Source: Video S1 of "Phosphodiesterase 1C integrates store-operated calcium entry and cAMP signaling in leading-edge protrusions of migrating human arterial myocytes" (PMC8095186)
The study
The authors culture smooth muscle cells from human arteries, alter enzymes that make or break down cAMP, and measure calcium, cAMP and the actin-rich leading-edge protrusions that cells can send through a porous membrane.

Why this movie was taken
To view leading-edge protrusions in live cells. The caption says only "Video S1"; from the methods, cells were transduced with LifeAct-TagGFP2 adenovirus (green, labels F-actin) and, 72 h later, plated on culture inserts with 3 µm pores. In the general assay, 0.5% FBS below the insert is the attractant and cells are followed for up to 4 h. Single green-channel panel, 640 by 512 pixels; 320 frames, about 33 distinct. No clock or scale bar is visible. Frame interval, duration, focal plane and any drug or siRNA treatment are not stated.

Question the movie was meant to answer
Where is the labelled actin seen, and how do its shape, position and brightness behave over time?

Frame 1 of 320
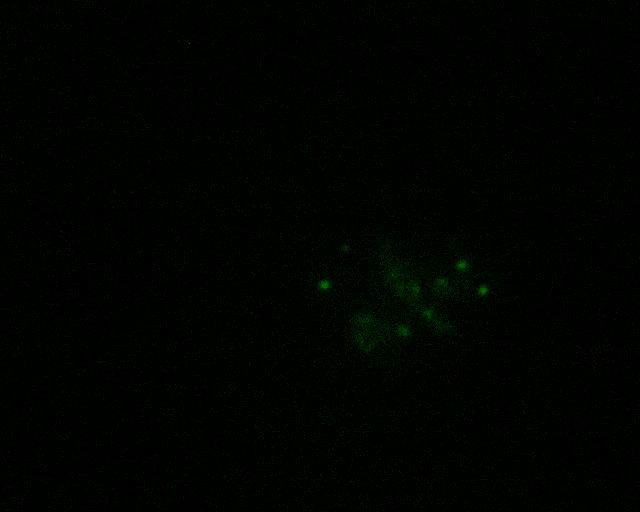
Arterial smooth muscle cells sitting on a porous membrane sense serum below and push actin-filled leading edges down through the pores. In migrating cells generally, actin polymerises against the front membrane through nucleators such as Arp2/3 and formins, while myosin II, driven partly by calcium through myosin light-chain kinase, contracts and retracts the network. cAMP, made by adenylyl cyclases and removed by phosphodiesterases, tunes both calcium and actin turnover. In a related study of human arterial smooth muscle, 3 µm pores let protrusions through but no nuclei (PMC6953054), so the assay separates leading-edge extension from whole-cell migration. LifeAct reports where F-actin is concentrated, though its brightness varies with expression, thickness and focus, and high LifeAct-TagGFP2 expression itself alters actin organisation and slows migration in other cells (PMC6397297).

At the start, labelled actin is confined to one cluster, probably a single cell or a few neighbours, with the rest of the field nearly dark. About eight compact, rounded foci, some bright and some faint, lie around and within two hazy patches. The foci are probably actin-rich protrusions in pores, seen end-on; adhesion-linked actin clusters are an alternative. The haze may be out-of-focus cell body or thin lamella already spreading. One frame cannot show whether these structures are growing, stable or retracting.

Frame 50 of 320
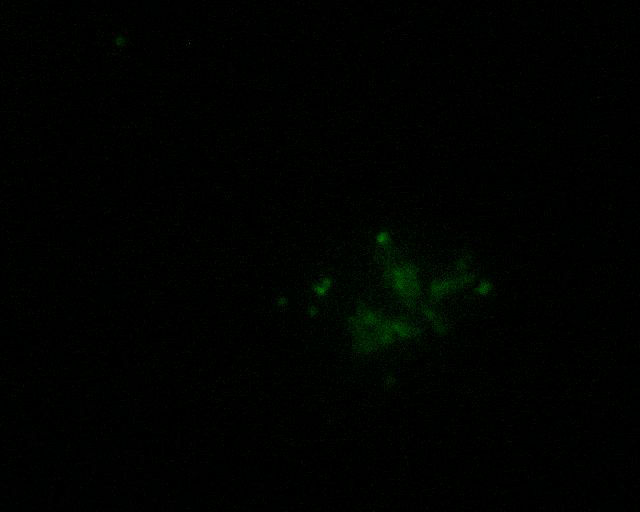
The smooth muscle cells are adding F-actin overall while individual sites rise and fall. Labelled area grows two- to threefold and total LifeAct signal about doubles by frame 50, as expected if more protrusions emerge and spread. A focus appears at the outer tip of the elongated central patch by frame 20 and persists, and small new foci arise beyond one flank at frames 40 and 50. On the opposite flank, one bright focus fades to less than half its starting brightness, while a separate focus beside it flashes up only at frame 30. Such opposite changes argue against focus drift alone and fit local polymerisation in some pores with disassembly or withdrawal from others.

Several compact foci also change shape. One flanking focus becomes two-lobed, another site broadens into a band, and the lower patch widens to merge with its neighbouring focus. Protrusions may be emerging from pores and spreading, so some of the haze may be thin lamella. A faint distant focus, clear by frame 30, probably belongs to another cell. The calcium or cAMP changes behind this are not visible.

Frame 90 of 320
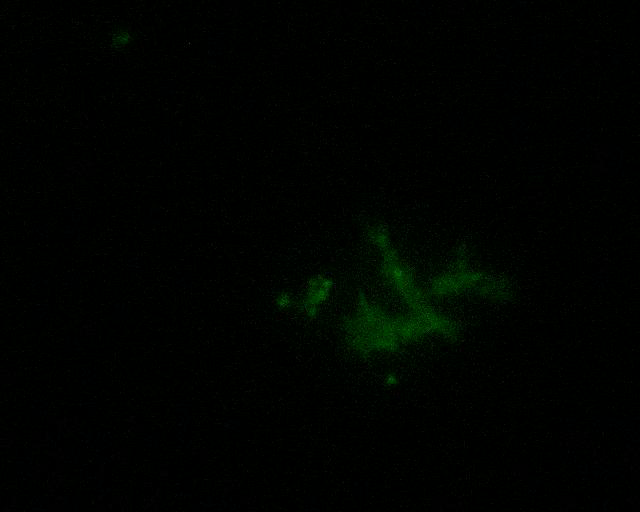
The actin structures are changing from separate foci and patches into a connected, branched network, as expected if protrusions that have come through neighbouring pores spread and meet. Labelled area and total signal both nearly double from frame 50 while the brightest spots hardly change, so the gain is mostly in extent. The central patch narrows into a strand reaching the outer-tip focus, which loses its compactness by frame 60. The link is not built smoothly: the strand stops short of the lower structures at frame 70, when a LifeAct focus appears briefly beside the junction, and becomes continuous with the lower patch by frame 80. That patch also extends a thin spike. The joined parts may be one cell's protrusions or two cells touching; contact alone cannot tell.

On one flank, a small focus brightens, then joins its spreading neighbour. The focus on the opposite flank broadens and dims, so its F-actin is probably dispersing into a thin lamella. Two outlying foci instead strengthen and stay largely compact, perhaps as earlier-stage protrusions; their sharpness argues against uniform defocus. Branched actin assembly could drive the spreading, but LifeAct cannot identify the nucleator.

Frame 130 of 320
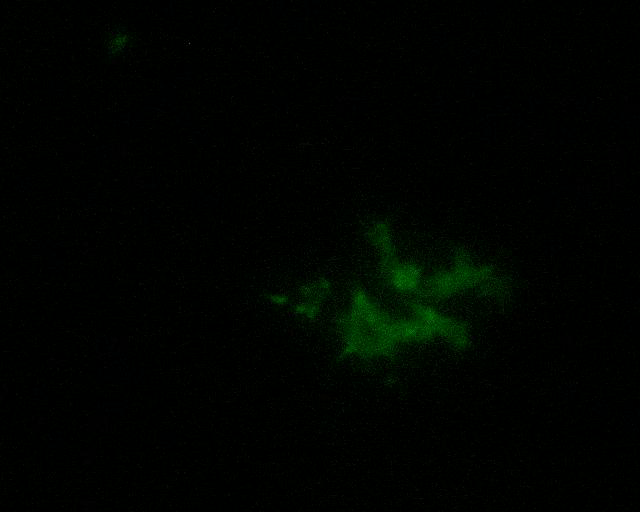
The smooth muscle cells keep spreading below while the strand pulls its F-actin together and its link to the lower patch fades, so that link is not permanent. Labelled area rises by more than 40% from frame 90. The central strand stays joined to the lower patch through frame 110 while budding a short side branch. The branch and strand then merge around the existing mid-strand focus, and by frame 130 this is a bright, rounded mass above a dark cleft, with only a faint trace of bridge left. Myosin-driven retraction could pull actin into such a mass, perhaps anchored at a pore, but new polymerisation there is also possible. Two overlapping cells could be separating, or one cell withdrawing a process.

The opposite flank spreads inward until its faint edge meets the strand. The lower patch spreads at its corners: its spike widens into a lobe, its opposite arm thickens, and a new thin spike grows from its outer corner, consistent with continued actin assembly. The compact flank cluster breaks into small foci, its outlying neighbour elongates, and the isolated focus below fades by more than half. These outliers did not simply mature, and the opposing changes again favour local turnover.

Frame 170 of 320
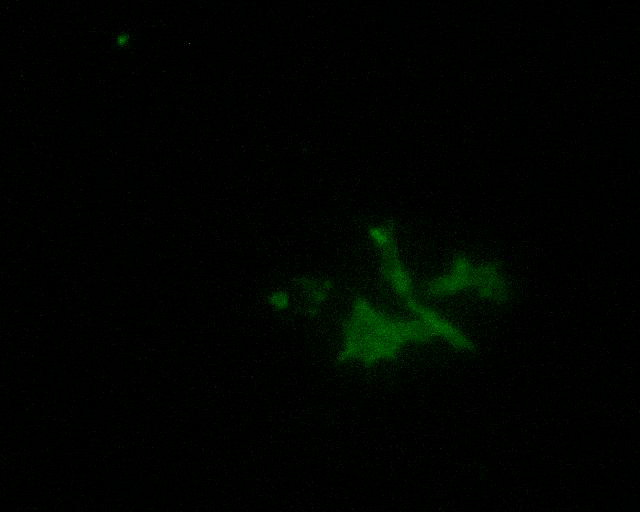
The smooth muscle cells stop gaining ground overall and redraw part of their F-actin into a narrow, nearly straight process. The strand's faint remaining bridge opens completely by frame 140 and is rebuilt by frame 170, at almost the same place. The rounded mid-strand mass tapers from frame 140, so it was a transient accumulation. The lower patch's outer arm slims into a band by frames 150-160, and the two ends meet by frame 170. This straightness suggests a process under tension, probably bundled actin with myosin II, although end-to-end overlap remains possible. The arm now lines up with the strand rather than with the broad patch, so it may belong to the strand's cell, with the patch a second cell touching it.

F-actin also concentrates again at the strand's outer tip, nearly doubling in brightness by frame 170, perhaps a renewed protrusion or adhesion. The patch's spike lengthens until frame 150, then shortens: a brief extension and retraction. The flank outlier rounds up and brightens while its neighbouring cluster fades, and the isolated focus below is lost by frame 150. The distant focus becomes compact while its total signal stays about level, by gathering of F-actin or slight refocusing, but refocusing cannot explain the opposite changes.

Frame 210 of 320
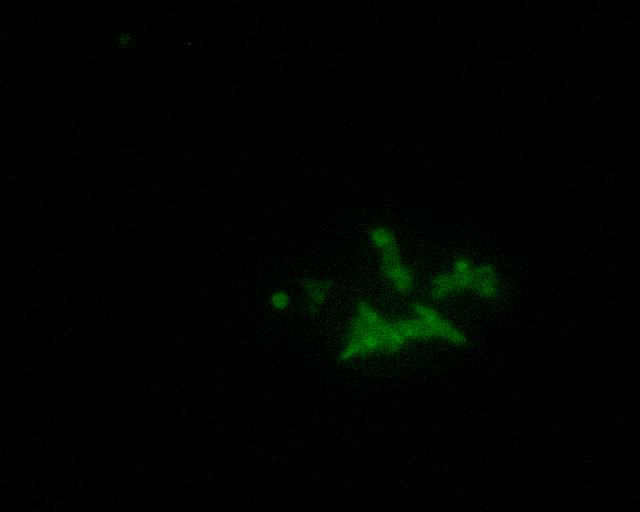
The smooth muscle cells are parting again and drawing their actin inward between points that hold fast. Labelled area falls about 13% from frame 170 while total signal stays level, so F-actin is becoming denser, not being lost overall. The narrow bridge thins through frame 190 and opens into a gap by frame 200, very close to where it broke before. The strand's inner end then rounds up while its outer tip stays in place as a larger, rounder LifeAct focus, where a compact focus also stood at frames 20-50; it is probably anchored in a pore or by an adhesion. The arm stays with the lower patch, which weakens my suggestion that it belonged to the strand's cell; two cells touching now fits better.

The lower patch's far edge pulls in mostly between frames 180 and 200, leaving a sharp corner, and by frame 210 F-actin brightens along the margin and in small foci. Concave edges between fixed corners are typical of myosin II contraction against adhesions, though myosin is not labelled. The opposite flank also condenses, with brighter knobs. The flank outlier becomes a compact disc. The distant focus loses more than half of its signal by frame 210, by disassembly, withdrawal or local defocus, while the main cluster does not dim.

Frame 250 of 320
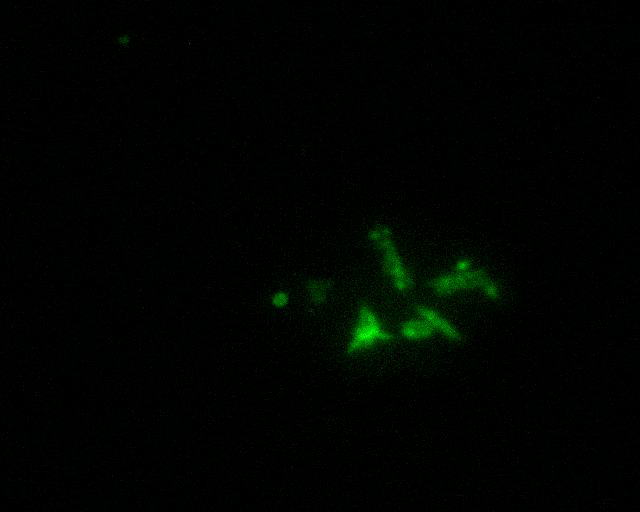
The smooth muscle cells are packing their actin into smaller, denser units, and the lower patch divides in two. Its middle pinches by frame 220 and deepens into a clear gap by frames 240-250. The triangular half shrinks by nearly a fifth between pointed, inward-curving sides while its LifeAct-rich core doubles in brightness, rising steadily after frame 220. Its total signal rises by less than a tenth, so most of the change is redistribution: F-actin already there is drawn into the core, as myosin II compaction would do, with little need for new polymerisation. The arm's inner end rounds up as if recoiling, beside a straight, probably bundled bar.

The break means the arm's staying with the patch at frame 210 was weak evidence for two cells: separate pieces could still be protrusions of one cell, joined through pores out of view.

The strand's tip breaks into small spots but keeps most of its brightness, while F-actin concentrates at its inner end. The opposite flank slims slightly, with brighter knobs, and the flank outlier becomes slightly smaller and about 30% brighter. Because all units sharpen together, slight refocusing may add to the effect, but cannot explain the split or the triangle's much larger change.

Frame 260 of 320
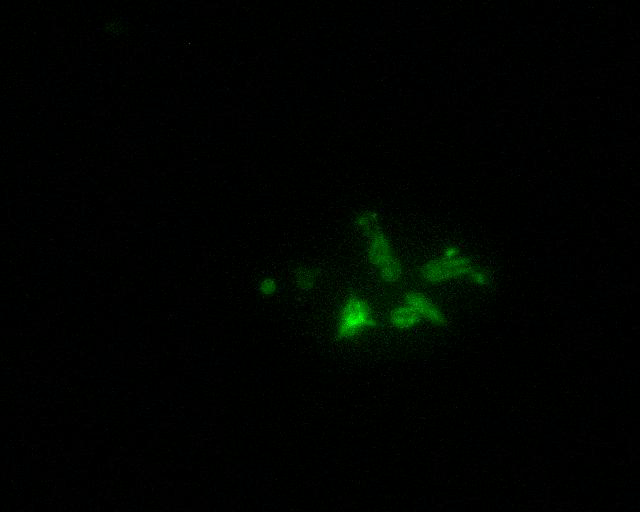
The smooth muscle cells keep nearly the same contracted layout, and no general easing of tension can be read from this step because the sample moved and the focus probably changed. All the structures, including the distant focus, shift together by about the same amount, so no cell migrated. The strand, opposite flank and flank outlier dim by about a sixth to a quarter at their brightest, and the distant focus softens most, which fits a focus change better than actin loss.

The triangular piece keeps its area and its LifeAct-rich core. Its sides bulge a little, so its tension may have dropped locally, but a different focal height would look similar. The strand covers about a tenth more area with the same total signal and keeps a thin neck to its faint tip; spreading or blur could both do this. The bar thickens at one end beside the rounded arm, whose centre now looks darker than its rim. On the opposite flank, F-actin resolves into two parallel bands, possibly bundles. Such finer detail suggests the units lie at different heights, some coming into focus as others leave it.

The gaps stay open, so the pieces have not rejoined.

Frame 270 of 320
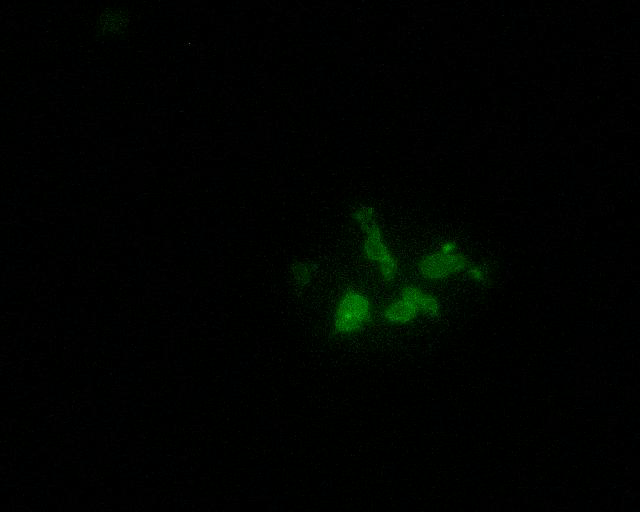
The smooth muscle cells lose one long-lived actin site. The compact flank outlier, a steady disc since frame 210, is gone without even a haze, while the fainter patch beside it remains about three-quarters as strong, so general dimming cannot explain its loss. The cell may have withdrawn that protrusion from its pore or disassembled its F-actin. The loss comes with another common shift of the sample, so a detached, rounded fragment drifting or being dislodged is also possible.

The triangular piece becomes a smooth lobe without growing: its area falls slightly, its side spike disappears and its LifeAct-rich core dims by nearly half to a small spot. Lower tension could round it, but evening-out of the core is also what defocus would give. The bar shortens, broadens and blends with the rounded arm, and the opposite flank's parallel bands become one even oval, so those bands may have been brief or have left focus. Its outer knob now stands nearly separate. The strand narrows at its inner end.

The other units all lose about a tenth to a fifth of their signal and soften, and the distant focus spreads into a blur, so defocus probably explains much of the smoothing. The distant blur carries more total signal than before, so more of that protrusion may also have entered view.

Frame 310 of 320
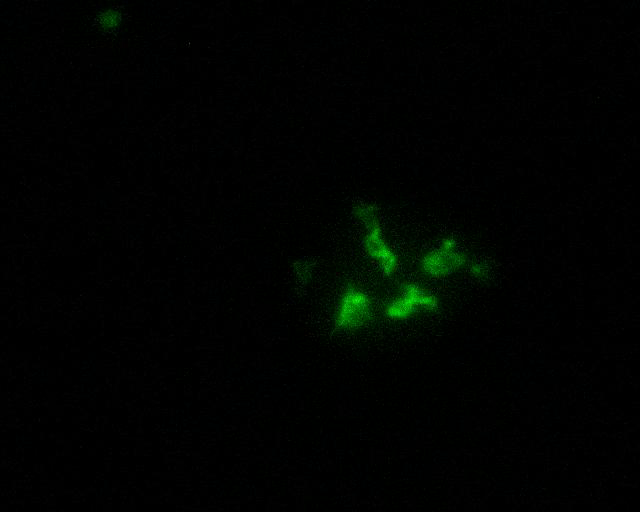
The smooth muscle cells show F-actin in dense bands and edges again, but most of this probably comes from refocusing. Little changes until frame 280. From frame 290 the distant focus turns compact just as the other structures sharpen, and by frame 310 all the main units are about 50-70% brighter at their densest points with almost no change in area. The distant focus brightens with them throughout, including after frame 290, so this shared rise cannot be taken as local actin assembly.

What sharpening reveals is still informative. The joined bar and arm form a bright, three-armed shape. The strand concentrates LifeAct along its inner half and around a darker centre, while its outer tip and the patch near the lost outlier stay faint. They may be thin or lie at another height, or F-actin may really have shifted inward; myosin II bundling or new polymerisation could do either. The triangular piece has lost its core spot by frame 280 and now carries F-actin near its margin and inner end, with a thin spike at its outer corner, perhaps an extension or a retraction fibre.

The flank outlier does not return with better focus, supporting true loss. The gaps stay open.

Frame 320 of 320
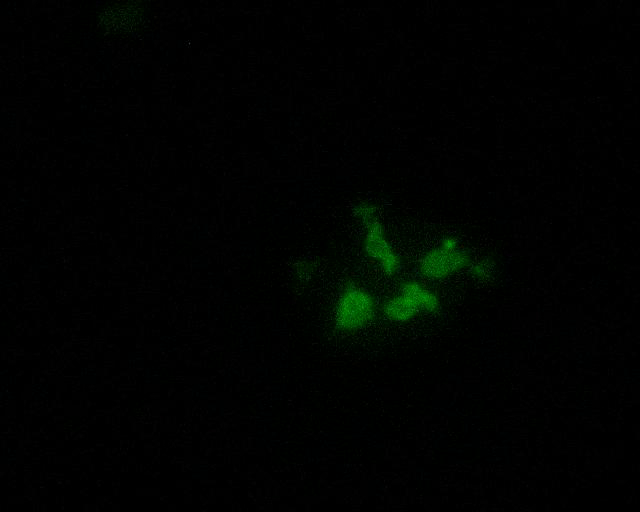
The smooth muscle cells keep the same separate actin-rich units to the end, and most of the apparent loss of dense F-actin here is probably optical. The bands in the strand and three-armed piece and the bright inner end of the triangular piece lose about a third of their peak brightness together, just as the distant focus swells into a faint blur. The final view resembles frame 280 more closely than frame 310, so the cells seem to return to an earlier appearance in one step, as a change of focus would produce, rather than to reach a new actin state.

Some spreading may still be real: the three-armed piece's arms broaden into lobes, and the triangular piece loses most of its thin spike. However, defocus could hide a spike and widen arms. The opposite flank's small knob stays compact and nearly as bright, so it is probably a stable F-actin site at a different height, perhaps a protrusion tip.

The gaps stay open and the flank outlier stays absent. The earlier splits, bridges and opposite local changes remain the better evidence for actin turnover and contraction; their calcium or cAMP control is not shown.

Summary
Arterial smooth muscle cells explore a porous membrane by assembling F-actin in protrusions, while contraction can pull those protrusions back. At frame 1, LifeAct marks compact foci around two hazy patches, probably protrusions in pores. Through about frame 130 the labelled area and total signal grow several-fold as foci spread, merge and form a branched network, although single sites also fade. Growth then stops. From frame 170 to 250 the area falls about a fifth while total signal holds or rises slightly, so F-actin is mainly condensed. One bridge is interrupted at frame 70, joined by frame 80, fades by 130, opens at 140, returns by 170 and opens again by 200. The lower patch pinches at frame 220 and is divided by frames 240-250; its triangular half shrinks while its core doubles in brightness, mostly by redistribution. This fits myosin II contraction. After frame 250, sample movement and focus changes account for most of the softening and sharpening, although the compact flank outlier disappears by frame 270. The gaps stay open to frame 320. The actin nucleators, myosin, calcium and cAMP are not visible.

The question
The movie answers this partly. Labelled F-actin lies in one local cluster plus a faint distant focus, absent at frame 1 and clear by frame 30. It changes from compact foci (frame 1) to spreading, branched sheets (frames 90-130), then to separate, denser units (frames 220-320). Some sites hold their position while neighbouring edges extend, break or pull in. Brightness rises and falls locally, most convincingly through frame 250. After that, shared brightening and dimming make brightness and edge shape unreliable. Only 33 distinct images exist, one every ten frames, so events are timed no better than that. The movie cannot show pore entry, protrusion length, cell number, rates or treatment effects, because membrane, depth and time are not marked.

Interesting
1. Some actin sites seem to be reused. A focus on the opposite flank at frame 1 fades by frame 50, and a knob brightens at the same place from frame 180 to the end, allowing for the common shift. The strand's outer tip holds a focus at frames 20-50 and again at frames 170-210. A second flank focus starts close to a later knob, but that knob creeps outward. The sites may mark pores or lasting adhesions. I am fairly confident of the first two positions, less of the cause. Z-stacks with labelled pores and paxillin would test it.

2. The bridge opens and closes repeatedly at nearly one place (open at frames 70, 140-150 and from 200; joined at 80-120 and 170-190). This could be one cell's process cycling between extension and retraction, or two cells touching repeatedly. I am confident of the sequence, not of its cause. Mixing cells with two membrane colours would identify owners, and blebbistatin would test whether myosin II drives the breaks.

3. The flank outlier remains a compact disc from frame 210 and is gone by frame 270, while its fainter neighbour persists. A protrusion may have withdrawn, or a fragment detached, perhaps when the sample moved. I am fairly confident of the loss, unsure of the mechanism. Three-dimensional imaging with a membrane label would distinguish these.

